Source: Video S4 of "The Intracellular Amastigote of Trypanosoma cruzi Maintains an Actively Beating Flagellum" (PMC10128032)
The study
The authors use live imaging to examine the short flagellum kept by the amastigote, the stage of this parasite that replicates in the cytoplasm of mammalian host cells, and its relation to the parasite body and the host cell.

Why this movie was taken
It is one of several movies of amastigotes from genetically different strains, made for comparison with the Tulahuén strain used in the main experiments. One live amastigote expressing SMP1-1-GFP (green, flagellar-targeted) is filmed inside a normal human neonatal dermal fibroblast. No drug treatment is stated. Single panel, only green is displayed; the host cell is not visibly labelled. The printed clock runs from 0.00 to 59.83 s over 293 frames, about 0.2 s apart. Scale bar 2 µm. The view is a 2D imaging plane.

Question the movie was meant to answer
How do the position and shape of the GFP-labelled flagellum behave over one minute in an amastigote of this strain inside a host cell?

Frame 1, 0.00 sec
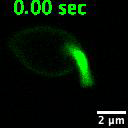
The system is a *Trypanosoma cruzi* amastigote, the replicative form that lives free in the host cytoplasm, here inside an unlabelled fibroblast. Its flagellum arises from a basal body, passes through the flagellar pocket and emerges at the anterior end. In other trypanosomatid stages, dynein sliding axonemal doublets bends the flagellum for swimming. The amastigote keeps only a short version, long regarded as largely inert, and the movie asks whether it holds still or changes shape and position over a minute. SMP1-1 belongs to a family of small myristoylated proteins that associate with the flagellar membrane, so the GFP reports flagellar outline and not the axoneme itself.

Now the parasite is an ovoid about 4 to 5 µm long, its surface traced by faint SMP1-1-GFP while the flagellum is far brighter, as expected for selective targeting. The flagellum is about 3 µm long. Its dimmer base lies within the anterior end, probably in the pocket, and the exposed part curves sharply just outside the body and then runs nearly straight to one side. The dimmer tip may lie partly out of the focal plane. One frame cannot tell whether this curve is a fixed posture, a moment in active bending, or deflection by surrounding host cytoplasm.

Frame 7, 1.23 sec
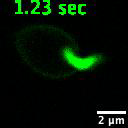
The amastigote's flagellum is beating, or at least bending sharply, which rules out the fixed posture left open earlier. For about 0.6 s the existing curve tightens slowly, drawing the tip toward the body. Within the next 0.2 s the distal part flips outward, its tip travelling about 2 µm, and by 1.23 s the flagellum holds the opposite curve. This slow bend and fast reversal probably reflect dynein sliding doublets on alternating sides of a working axoneme; a push from the host cytoplasm would less easily explain so sharp a local reversal.

The new bend appears first near the tip, blurred by its speed, and then sits closer to the base. That hints at tip-to-base propagation, as known in other trypanosomatids, though one reversal in such a short flagellum is weak evidence. The body tilts and its posterior end shifts by roughly half a micrometre, probably because the flagellum pushes against viscous cytoplasm.

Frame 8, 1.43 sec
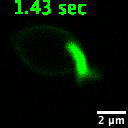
The amastigote's flagellum reverses again, so the opposite bend was one phase of a repeated movement. Within 0.2 s the distal half swings back by roughly 2 µm, and the deep outward curve gives way to a gentle arc bending the other way, the same sense as at the start. Dynein activity has probably switched back to the opposing doublets.

The tip is smeared into a faint fan, so it was probably still moving during the exposure, either finishing this stroke or starting the next. Sampling at about 0.2 s could also miss whole strokes, so neither beat rate nor propagation direction can be read here.

The anterior end and flagellar base shift about 0.4 µm opposite to the sweep. This looks like recoil from a flagellum pushing on viscous surroundings; a passing cytoplasmic flow would more likely carry body and flagellum the same way. The parasite rocks without clear net travel.

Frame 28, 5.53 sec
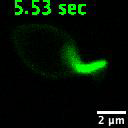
The amastigote's flagellum keeps switching bend direction almost without rest, so the activity looks vigorous but irregular. The original hook stands from 1.64 to 2.05 s, yet the tip fans at 2.25 s, the distal third bends the opposite way at 2.46 s, and the hook is back by 2.87 s. Dynein therefore probably switches sides within a few tenths of a second.

At 3.07 s the flagellum takes an S shape: an original-sense curve about 1.1 µm from the visible base and an opposite one beyond 2 µm. By 3.28 s the opposite bend lies near 1.9 µm, and by 3.48 s only a shallow one near 1.5 µm remains. This fits local dynein switching and tip-to-base propagation, though each shape could also belong to a separate unsampled stroke. The opposite bends at 4.92 and 5.53 s are not one bend moving baseward, because the original hook returns between them at 5.12 to 5.33 s.

The base is now dim and broad, most likely tilted out of focus, since SMP1-1 would hardly leave within a second. The body has tilted too, its posterior end moving about half a micrometre, with little net travel.

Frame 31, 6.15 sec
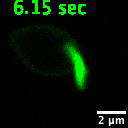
The amastigote's flagellum holds one bend for about 0.4 s, then throws it off in a single fast stroke, the same hold-and-flip pattern as before. Until 5.94 s the sharp bend outside the body and the straight distal part barely change. By 6.15 s the tip has swept about 2.5 µm, and the flagellum lies close across the anterior end in a gentle arc of opposite sense. Opposing dynein sets have probably switched dominance abruptly; slow relaxation of a passive bend would leave intermediate angles over several samples.

At 5.94 s a faint second image of the distal part already points toward the new position, so the flagellum probably spent a small fraction of that exposure there. A weaker trace at 5.53 s suggests that some apparent holds may hide brief strokes.

The base is again narrower and brighter, supporting the earlier reading that it had tilted out of focus. The body rocks by only a few tenths of a micrometre, so this stroke brings little displacement.

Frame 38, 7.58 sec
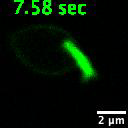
The amastigote's flagellum shifts from wide, whole-length strokes to smaller movements concentrated near the tip. By 6.35 s the distal half has swung back outward about 2 µm; by 6.56 s the flagellum arcs the opposite way, its tip smeared into a fan with a faint trace of the outward posture, so two reversals fit within about 0.4 s. From 6.97 s the shaft stays comparatively straight while the tip blurs and shifts by roughly 1 µm or less.

At 7.17 s a slight bend nearer the body coexists with an opposite bend at the tip, so dynein probably switches locally along the axoneme. This fits bends starting distally, but the tip bend is not seen reaching the base: by 7.58 s the shaft again curves gently the other way. It may have died out, or travelled between samples.

The body barely rocks during these smaller movements, consistent with weaker force on the cytoplasm.

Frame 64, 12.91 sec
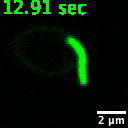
The amastigote's flagellum keeps beating through most of these five seconds and rests only briefly. The original hook is crisp at 8.40 to 8.61 s, but the flagellum bends the opposite way at 7.99 and 9.02 s, and its tip is split or fanned in most exposures from 9.22 to 11.06 s. The tip therefore probably took up more than one position within each exposure, with full hooks at 9.84 and 10.65 s between these strokes. The shaft stays comparatively straight while the tip fans, suggesting that dynein is again bending mainly the distal axoneme.

The hook is crisp at 12.09 s, but the tip splits at 12.29 s and is thrown outward at 12.50 s before the flagellum settles again. The hook at 12.91 s, with its bend nearer the base and a longer straight tip, is therefore a new bend and not the earlier one migrating slowly.

The base fades with some strokes, near 9.0 and 10.2 s, but stays bright through the fans at 11.06 and 12.29 s. Rapid motion alone does not explain the fading, so tilt remains likely. The body rocks by several degrees with little net travel.

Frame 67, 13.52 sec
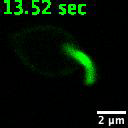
The amastigote's flagellum breaks out of its held hook with a small distal stroke, so the pause seen at 12.91 s lasts only about 0.2 s longer. By 13.32 s the proximal shaft is still defined, but the tip is fanned outward over roughly 1 µm. At 13.52 s the flagellum curves in its original sense again, with the sharpest bend about 2 µm from the base, nearly 1 µm farther out than before. The old bend may have moved tipward, but given the fan, the flagellum more likely straightened briefly and dynein then started a new bend distally.

The anterior end shifts about half a micrometre opposite to the outward stroke, while the posterior end tilts the other way. This fits recoil, but the base begins shifting by 13.11 s, before any visible tip stroke, so host cytoplasm or unsampled movement may contribute.

The base fades mainly at 13.32 to 13.52 s and is faintest at 13.52 s, when the distal flagellum is again fairly well defined. Tilt out of focus therefore probably contributes, though motion of the shaft during the stroke may add to it.

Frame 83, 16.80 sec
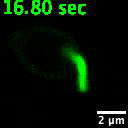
The amastigote's flagellum is in another active phase, repeatedly leaving its original hook and returning to it within about a second. It first swings broadly into the opposite bend at 13.73 s, and at 14.14 s the proximal shaft is almost straight while the tip splits between two directions. The hook then rests from 14.34 to 14.75 s, a clear opposite bend stands at 15.16 s, and the original sense is back by 15.57 s. The flagellum is thrown outward again at 15.98 s, its tip fans at 16.19 s, and it rests in the hook from 16.39 to 16.80 s.

Both fans spread from about 2 µm beyond the visible base, so dynein probably starts these reversals in the distal third. During the first rest the bend moves from about 2.1 to 1.3 µm from the base while the straight tip lengthens, in three sharp successive frames. This is compatible with slow tip-to-base travel of one bend, although a quick stroke could hide between samples.

The base fades in the outward posture at 15.98 s as well as in the crisp hook at 16.80 s. The fading therefore follows neither posture alone, and probably reflects tilt of the body. The body hardly travels.

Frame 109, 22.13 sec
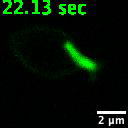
The amastigote's flagellum stays in an active phase, with strokes in almost every exposure. It takes the opposite bend at 17.01 s, splits or fans through 17.21 to 18.85 s with only a brief hook at 18.03 s, and calms at 19.06 to 19.26 s into a gentle original curve. At 18.64 and 21.31 s the proximal shaft is straight and well defined, but beyond a point about 2 µm from the visible base the tip fans out. Dynein is probably switching mainly in the outer axoneme, completing at least one stroke within a single exposure.

The original hook is strong at 20.28 s, with a faint second tip, and crisp at 20.49 s, so this posture is held for only about 0.2 s. The flagellum bends the opposite way at 20.90 s. At 21.51 to 21.72 s it forms an S in the reverse order from the one near 3 s: a slight opposite curve near 0.9 µm and an original-sense bend toward the tip. Both orders of S fit dynein switching locally along a working axoneme more easily than passive deflection. The opposite sense is back by 22.13 s.

The base is dim when the flagellum points outward at 17.62 s, again showing that fading is not tied to one posture. The body still barely travels.

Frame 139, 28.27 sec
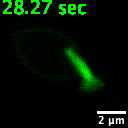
The amastigote's flagellum rests briefly in its original hook, then beats in both directions for about five seconds. The hook is crisp from 22.74 to 23.36 s, about 0.6 s and the longest rest so far, with its bend steady near 1.5 µm from the visible base. The tip is thrown outward at 23.56 s, and the whole distal half bends the opposite way at 23.77 to 23.97 s while the body turns several degrees against it, as torque recoil would predict.

The opposite bends at 25.20 and 26.23 s are separate visits: original hooks stand at 24.59 to 25.00 s, and the tip splits between both directions at 25.41 and 25.61 s. Opposite bends here are brief, while the original hook returns more often and lasts longer, so dynein or the surrounding cytoplasm probably biases the flagellum toward that side.

At 26.64 to 27.25 s the shaft is nearly straight and only its outer part turns in the original sense, about 2 µm out. This fits young bends starting distally. By 28.27 s only the tip fans, over about 1.7 µm, so activity has again narrowed to the outer axoneme. The base shifts roughly 0.4 µm, with little net travel.

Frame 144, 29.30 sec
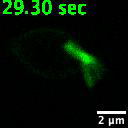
The amastigote's flagellum pauses only briefly before beating again, and the proximal shaft swings too. By 28.48 s it has settled from the fan into its original hook, which it holds with little change until 28.68 s. From 28.89 s the distal third is dim and spread out, and by 29.09 s the flagellum is nearly straight with the tip fanned outward. By 29.30 s the distal part fans over about 1 µm, brightest near the hooked position, where it probably spent more of the exposure.

The proximal shaft stays straight but swings back and forth by roughly 15° between these last samples. I earlier placed the pivot in the distal third; dynein-driven bends probably also reach the base, though body rocking could contribute.

The base broadens, sharpens and broadens again at about 0.2 s intervals, which suits movement with individual strokes, in or out of plane. The body also rotates, its posterior end shifting by roughly half a micrometre, probably partly as recoil, with little net travel.

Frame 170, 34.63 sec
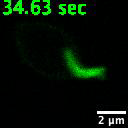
The amastigote's flagellum goes through several complete reversals, with one longer rest in its original hook. A gentle original curve at 30.12 to 30.33 s gives way to an outward stroke at 30.53 s and a strong opposite bend at 30.73 s, and the hook is back by 31.14 s. The deeper hook seen at about 31 to 32 s is therefore a new bend and not a slow tightening of the earlier one.

After another outward stroke at 31.55 s the hook stays from 31.76 to 32.37 s with its bend near 1.1 µm from the visible base. This probably reflects sustained dynein dominance on one side, like the slow tightening at the start. The opposite bend then stands at 32.58 to 32.78 s. The tip splits at 32.99 s, the hook returns at 33.19 s, and the tip splits again about 2 µm out at 33.81 s. The hook returns at 34.01 to 34.22 s and the opposite bend by 34.63 s.

The base dims while the hook is crisp but stays sharp during the 33.81 s fan, again favouring tilt. By 34.63 s the body has rotated opposite to the outward-swung flagellum, its anterior end shifting about 0.5 µm, as torque recoil would predict.

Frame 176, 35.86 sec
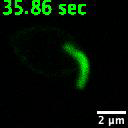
The amastigote's flagellum completes two reversals from the opposite bend in about a second, repeating the hint of tip-to-base bending seen near 3 s. At 34.83 s the proximal shaft is nearly straight while the tip leaves a faint trace in its outward position, so it probably left that posture partway through the exposure. From 35.04 to 35.24 s the shaft bends in its original sense about 1.2 µm from the visible base while the tip curves slightly the other way. By 35.45 s only a shallow opposite bend remains, now near midshaft. The tip bend may have moved baseward and replaced the older one, with dynein switching locally along the axoneme, but a fresh stroke between samples could look the same.

The original hook returns by 35.65 s and barely changes by 35.86 s. Over the interval the body turns against the flagellum's inward swing, its posterior end shifting roughly 0.5 to 1 µm. This strengthens the torque-recoil reading, with little net travel.

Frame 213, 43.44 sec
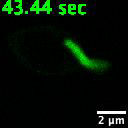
The amastigote's flagellum alternates between its two postures throughout these seconds, and bends of both senses form at about the same place. It bends the opposite way at 36.47 s and takes an S shape at 36.68 s, with the original curve near 1.5 µm from the visible base and an opposite one near 2.7 µm. The original hook is back by 36.88 to 37.08 s. The opposite bend then rests from 37.29 to 37.70 s near 1.9 µm while the body stays turned against it, so this posture too can be held for about 0.4 s.

The tip splits at 38.11 and 38.31 s, an opposite bend follows at 38.73 s, and the original curve is crisp at 39.13 to 39.34 s. By 39.55 s an opposite bend appears about 2.1 µm out while the proximal curve persists, and the tip then fans until 40.16 s. A second opposite bend stays near 2.1 µm from 41.18 to 41.59 s and shows no clear baseward travel. An original bend stands at the same place by 42.00 to 42.21 s, and the opposite sense returns by 43.44 s. Dynein probably initiates bends there, since passive whipping would need more proximal movement, though a more flexible distal axoneme could contribute.

The body rocks but barely travels.

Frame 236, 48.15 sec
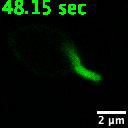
The amastigote's flagellum alternates between its two favoured postures about once a second. At 44.26 s it shows two opposing bends at once: an original-sense curve about 1 µm from the visible base and an opposite one about 2 µm out. By 44.46 to 44.67 s only the opposite sense remains, near 1.9 µm. A passive rod pushed by cytoplasm would less easily take this S shape, which supports local dynein switching along the axoneme. The opposite bend hardly moves along the shaft, so base-ward travel is not shown here.

The hook returns at 44.87 to 45.08 s with a faint outward trace, then a second S at 45.28 s gives way to an opposite bend until 45.69 s. The next hook, at 45.90 to 46.31 s, is farther out, near 2.1 µm and then 2.5 µm, so it is a new bend. By 47.33 s the tip splits between both directions, the hook is back at 47.54 to 47.74 s, and at 48.15 s the opposite bend stands crisp.

There the base is dim while the distal part is sharp, so this fading accompanies either bend sense and probably reflects out-of-plane tilt. The body rocks but hardly travels.

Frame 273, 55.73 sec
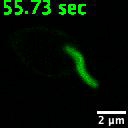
The amastigote's flagellum alternates between both postures nearly every second, then rests in its original hook before beating again. The opposite bend is seen at 48.15, 49.38, 50.41, 51.22 and 52.04 s, but the original sense returns between these visits, at 48.56, 50.00, 50.82 to 51.02 and 51.63 to 51.84 s. Dynein is therefore driving full reversals and not small strokes around one posture. The nearly even spacing could be a real slow rhythm or an alias of faster beating, since samples are 0.2 s apart.

At 52.86 s the tip splits widely. From 53.07 to 53.68 s the original hook is crisp and still, about 1.3 µm out, matching the longest earlier rest. An S shape follows at 54.30 s and an opposite bend at 54.71 to 54.91 s. The hook is back at 55.32 to 55.53 s, and at 55.73 s an original curve near 1.1 µm is followed by an opposite one near 2.1 µm in a sharp flagellum with no second tip trace. This repeats the earlier S shapes and strengthens the case for local dynein switching. The arrangement fits a new bend starting distally while an older one sits nearer the base, but propagation itself is not seen. The body still barely travels.

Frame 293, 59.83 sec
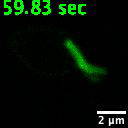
The amastigote's flagellum is still beating as the minute ends, showing no sustained arrest or steady rhythm. The S shape at 55.73 s is shallower at 55.94 s, its two bends hardly displaced, and gives way to an original hook by 56.14 to 56.34 s. The distal bend thus seems to fade where it formed, although an unsampled stroke is possible. The tip splits at 56.55 to 56.76 s, the hook is back at 57.17 s, and by 57.58 to 57.78 s the flagellum has swung to the opposite posture while the body tilts against it, again fitting torque recoil. The original sense then lasts from 58.19 to about 59.01 s with small tip movements.

At 59.21 s the flagellum forms an S in the reverse order, like the one near 21.5 s: a slight opposite-sense curve near the base and an original-sense one near 2.3 µm. Seeing both orders again supports dynein switching locally along a working axoneme, although base-ward travel remains unproven. The tip splits at 59.42 s, and at 59.83 s the proximal shaft is straight and the distal part turns outward, with a faint second trace. The body ends the minute close to where it began: the flagellum rocks it but does not visibly propel it, and its function here remains unknown.

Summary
This amastigote's short flagellum beats actively and irregularly inside the fibroblast. SMP1-1-GFP shows its membrane outline; axonemal dynein, the probable motor, is not labelled. At 0.00 s the flagellum curves just outside the anterior end; by 1.23 s it has flipped to the opposite curve, and by 1.43 s it has swung back. Bend sense then changes at least 70 to 100 times in the minute, depending on how small a bend is counted, and more than a quarter of exposures catch a broad, fanned or split tip. The flagellum rests in one posture only briefly: the opposite bend for about 0.4 s (5.53–5.94 and 37.29–37.70 s) and the original hook for up to about 0.6 s (22.74–23.36 and 53.07–53.68 s). Similar postures seen a second apart are usually separate visits. The original hook is seen about twice as often as the opposite bend. Many strokes pivot about 2 µm from the visible base. Bends of both senses coexist, for example at 3.07, 21.51, 44.26, 55.73 and 59.21 s, which fits dynein switching locally along the axoneme. The body rocks against the strokes but ends within about 0.2 µm of where it began. The overall dimming is probably bleaching and does not show SMP1-1 loss.

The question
The movie answers clearly that, in this amastigote, flagellar position and shape both change repeatedly throughout the minute. The base stays at the anterior end while the free part reverses curvature: compare the original hook at 0.00 and 35.86 s with the opposite bend at 22.13 and 59.83 s. Reversals within about 0.2 s (1.23–1.43 s), and S shapes, favour active bending over passive deflection. In the study's single CL Brener and Brazil movies the flagellum keeps one shape for up to about 4 to 5 s, so this parasite looks more restless.

It answers only partly how the flagellum beats. Sampling at 0.2 s, blurred tips and a single plane hide the true beat rate, propagation direction and three-dimensional shape. One parasite, of uncertain strain, cannot establish strain-wide behaviour or differences from Tulahuén.

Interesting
1. Bends often appear distally, and S shapes occur in both orders (55.73 and 59.21 s). This could mean bends start near the tip and travel baseward, as in *T. brucei* (PMC9536576); amastigotes are reported to keep a 9+2 axoneme (PMC10286712). A few sequences fit (3.07–3.48 and 14.34–14.75 s), but across successive frames bends move baseward only slightly more often than tipward. I am fairly confident of local bending, much less so of direction. Imaging at 100 frames per second or faster, with kymographs of curvature, would test it; disrupting axonemal dynein should abolish the bends.

2. The flagellum repeatedly revisits two opposite postures, with short, irregular rests and a preference for the original hook. Dynein regulation may be biased or bistable, or the cytoplasm may resist one side. I am confident of the postures, but their cause is a guess. Dwell times could be compared across many parasites, inside cells and after release into media of different viscosity.

3. The body counter-rocks by several degrees, opposite to the flagellum and within the same 0.2 s, without visible net travel. Strokes may be too irregular to propel it, or host structures may confine it; stirring nearby cytoplasm is another possible role. I am confident of the rocking, not of its function. Tracking labelled host cytoskeleton and tracer particles around motile and dynein-deficient amastigotes would help.

